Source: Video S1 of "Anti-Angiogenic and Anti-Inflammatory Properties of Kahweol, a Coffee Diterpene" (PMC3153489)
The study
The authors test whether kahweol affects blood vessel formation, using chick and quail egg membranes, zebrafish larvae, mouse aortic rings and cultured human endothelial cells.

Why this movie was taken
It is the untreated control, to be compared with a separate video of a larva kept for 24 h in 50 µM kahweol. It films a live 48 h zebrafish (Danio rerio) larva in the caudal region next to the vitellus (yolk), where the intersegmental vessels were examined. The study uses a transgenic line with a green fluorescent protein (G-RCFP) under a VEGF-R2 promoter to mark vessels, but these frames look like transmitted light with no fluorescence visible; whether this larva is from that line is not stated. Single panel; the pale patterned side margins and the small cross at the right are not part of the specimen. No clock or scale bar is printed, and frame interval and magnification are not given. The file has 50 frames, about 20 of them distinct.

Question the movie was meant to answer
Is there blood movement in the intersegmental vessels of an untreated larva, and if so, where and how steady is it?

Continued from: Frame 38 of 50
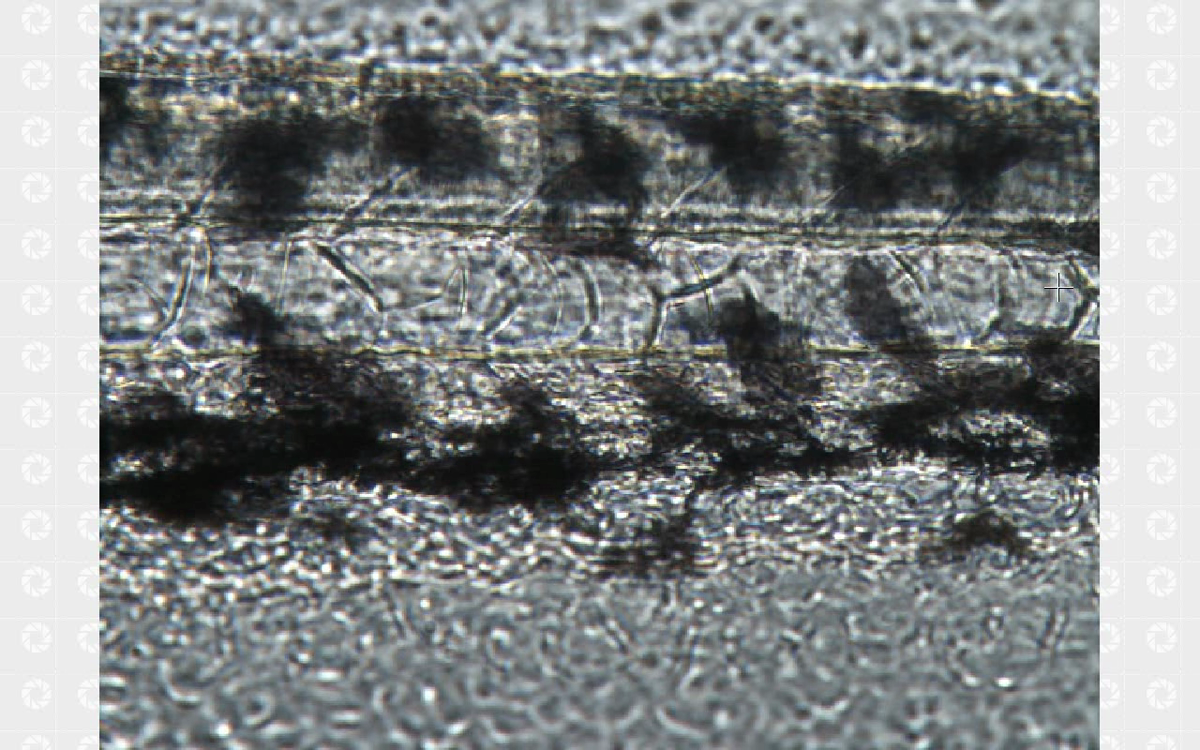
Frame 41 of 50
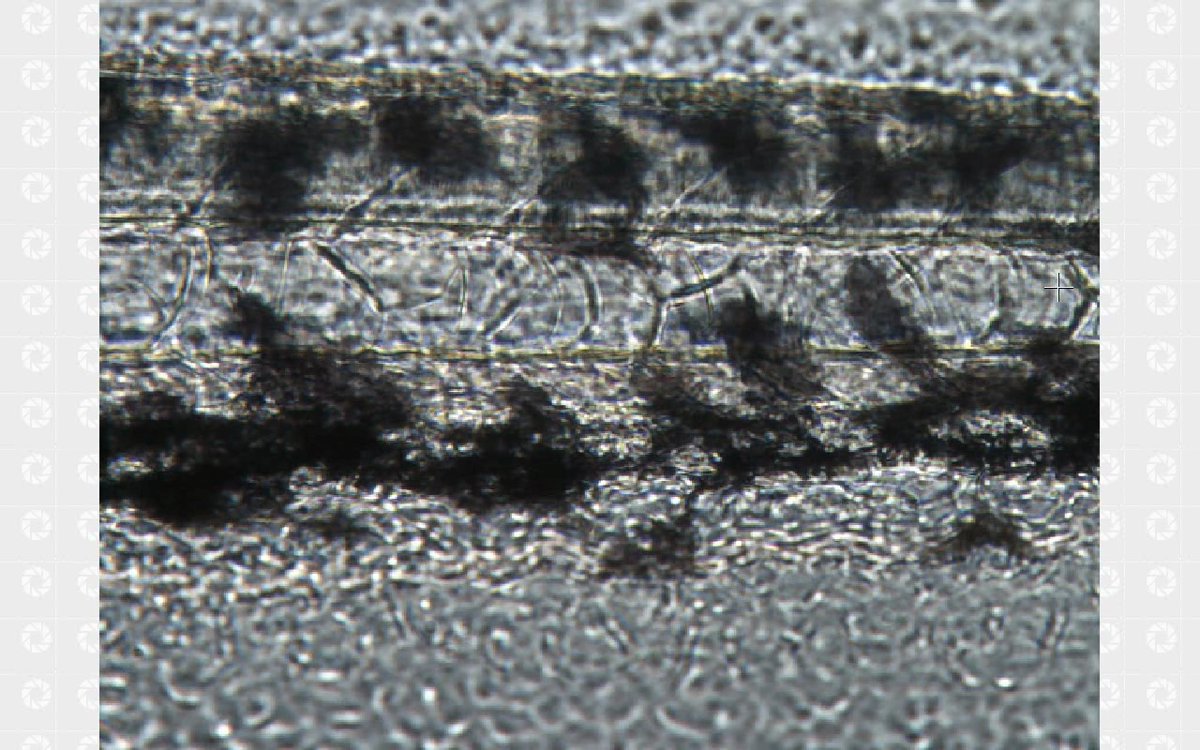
The heart appears to be driving another surge through the presumed aorta, at least the fifth. Beneath the notochord, the short, curved outlines of single blood cells give way to lengthwise streaks across much of the view, while the notochord sheath and partitions stay sharp. The change again falls in one step after a repeated image, so neither its onset nor its direction can be read. Slowing followed by renewed fast flow further supports a pulse.

The presumed vein has replaced its cells without smearing to match, so no link to the aortic pulse is visible there.

The intersegmental vessel that had looked empty is carrying blood again, with about three cells spread from its root to the muscle. Its lumen was therefore open, and the gap came from uneven delivery of red cells or a brief pause in flow. The other five vessels also hold cells in new positions. Where one branch point sends few red cells, neighbours can take more, which would make each narrow branch intermittent even under steady axial flow.

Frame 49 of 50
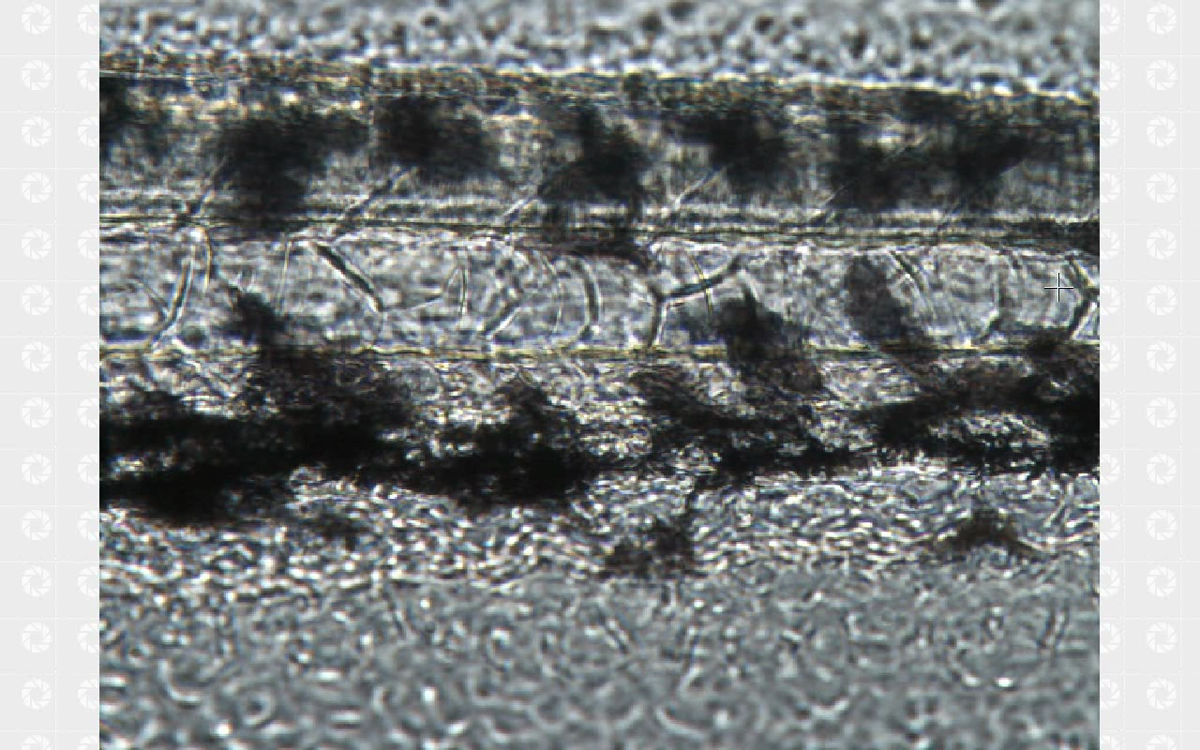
The presumed aorta stays fast, then slows, as expected when the heart relaxes between ejections. Beneath the notochord, streaks persist at first, then soften into grains and finally sharpen into short, curved outlines of single blood cells. At least five surges, each followed by some slowing, make a heartbeat-driven pulse the best explanation, though its rate remains unknown.

Venous cells keep exchanging throughout, still without a visible lock to the arterial pulse. Cells also recur in a short channel that crosses the aorta and heads toward the vein, in line with the slanting root of one intersegmental vessel. It may be a venous intersegmental root draining into the vein.

Five of the six intersegmental vessels carry cells in every new image, one packing several into a row near the upper edge of the notochord by the end. The sixth shows about three cells at first and then none in the next two images. This untreated larva therefore has perfused intersegmental vessels, mostly sustained, with red cells arriving intermittently in at least one.

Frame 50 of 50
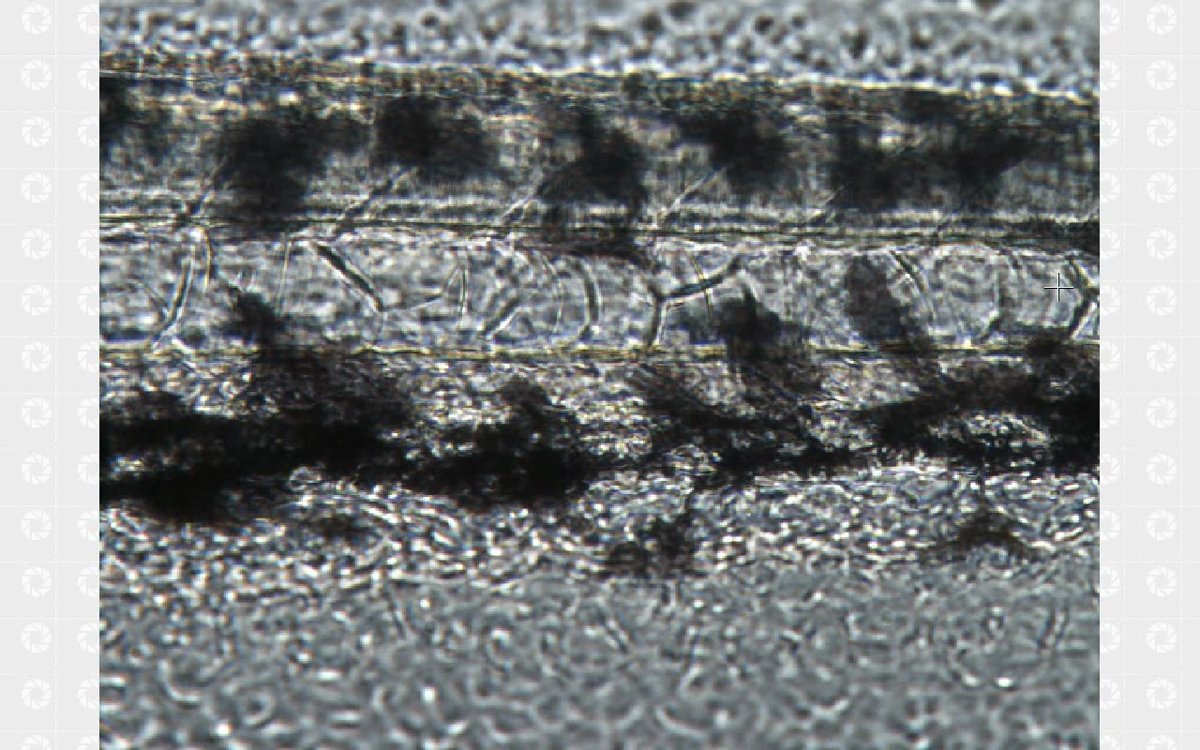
Blood is still moving in the axial, intersegmental and dorsal longitudinal vessels as the movie ends. In the presumed aorta, cells have changed places but remain mostly short outlines and grains, so flow is still in its slow phase and no new surge is evident.

The presumed vein has exchanged its cells too. Some below the main melanophore row now lie as elongated lines along the vessel, but cells elsewhere do not, so this more likely shows how packed cells are turned than a change in venous speed. A ring-like, cell-sized body at the vein's upper edge has kept its place while blood passes below it, so it is probably wall tissue or an adherent cell.

Five of the six intersegmental vessels hold cells in new positions, and the sixth again shows none. This control therefore documents pulsatile aortic flow together with blood passing through the intersegmental vessels and along the back. Supply to the segments is sustained overall but uneven from vessel to vessel, and its direction and speed stay unread.

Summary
The heart drives blood through this two-day zebrafish trunk in a connected circuit. The aorta probably runs just beneath the notochord and the cardinal or caudal vein below the main melanophore row; six intersegmental vessels climb across the notochord and muscle, and a dorsal longitudinal vessel runs along the back. Blood cells move in all of them from the first change of image. Only frame numbers can be given, because the interval is unknown and many frames repeat. Aortic cells smear into lengthwise streaks near frames 6, 12, 20, 30 to 36 and 41 to 44, and show as single-cell outlines near frames 1, 9, 15 to 17, 22 to 25, 38 and 49 to 50. At least five surges fit a beating heart but give no rate or flow direction. Venous cells keep exchanging without comparable smearing, as expected if the pulse is damped before the vein. Notochord, sheath and segment lines hold still, so body movement cannot explain the changes. The tissue looks intact from start to end.

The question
Yes. Blood moves in the intersegmental vessels of this untreated larva. Single cells appear, shift and are replaced along six upright tracks, one per segment, from the notochord's lower edge through the muscle, and they pass along the dorsal longitudinal vessel. Tissue between the tracks shows almost no such cells. The supply is sustained overall but uneven: three vessels toward one end of the view hold cells in every distinct image, two others only rarely look empty, and the sixth has none in frames 38, 47, 49 and 50, although it carries about three in frames 41 and 44. Direction, speed and pulsation within these vessels cannot be read, because cells cannot be matched reliably between images. Vessels without red cells could still carry plasma. In the companion movie of a kahweol-treated larva, the same comparison finds cells moving in the axial vessels but virtually none in the intersegmental region; one larva each cannot establish the cause.

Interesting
1. Two intersegmental vessels fork at the notochord, and one slanting root lines up with a short channel that crosses the aorta toward the vein. This could be a venous intersegmental vessel, or left and right vessels overlying each other. In other embryos such vessels become venous when a venous sprout joins them to the cardinal vein [PMC6294260]. Confidence is high for the fork, low for its identity. Faster imaging in an artery and vein reporter line would settle it.

2. One vessel is intermittent while its neighbours keep running: cells linger near its root in frames 20 to 25, are gone by 28, and the vessel later empties and refills. Uneven sharing of red cells at branch points, a small pressure difference between its ends or brief lodging could explain this. Confidence is high for the intermittency and low for the cause. High-speed tracking of labelled red cells with a plasma dye would separate these.

3. A ring-like, cell-sized body at the vein's upper edge stays put throughout while blood passes below it. It could be wall tissue, or an adherent macrophage or blood progenitor. Confidence in its identity is low. Longer imaging with endothelial, macrophage (mpeg1) and progenitor (cd41) reporters would identify it.

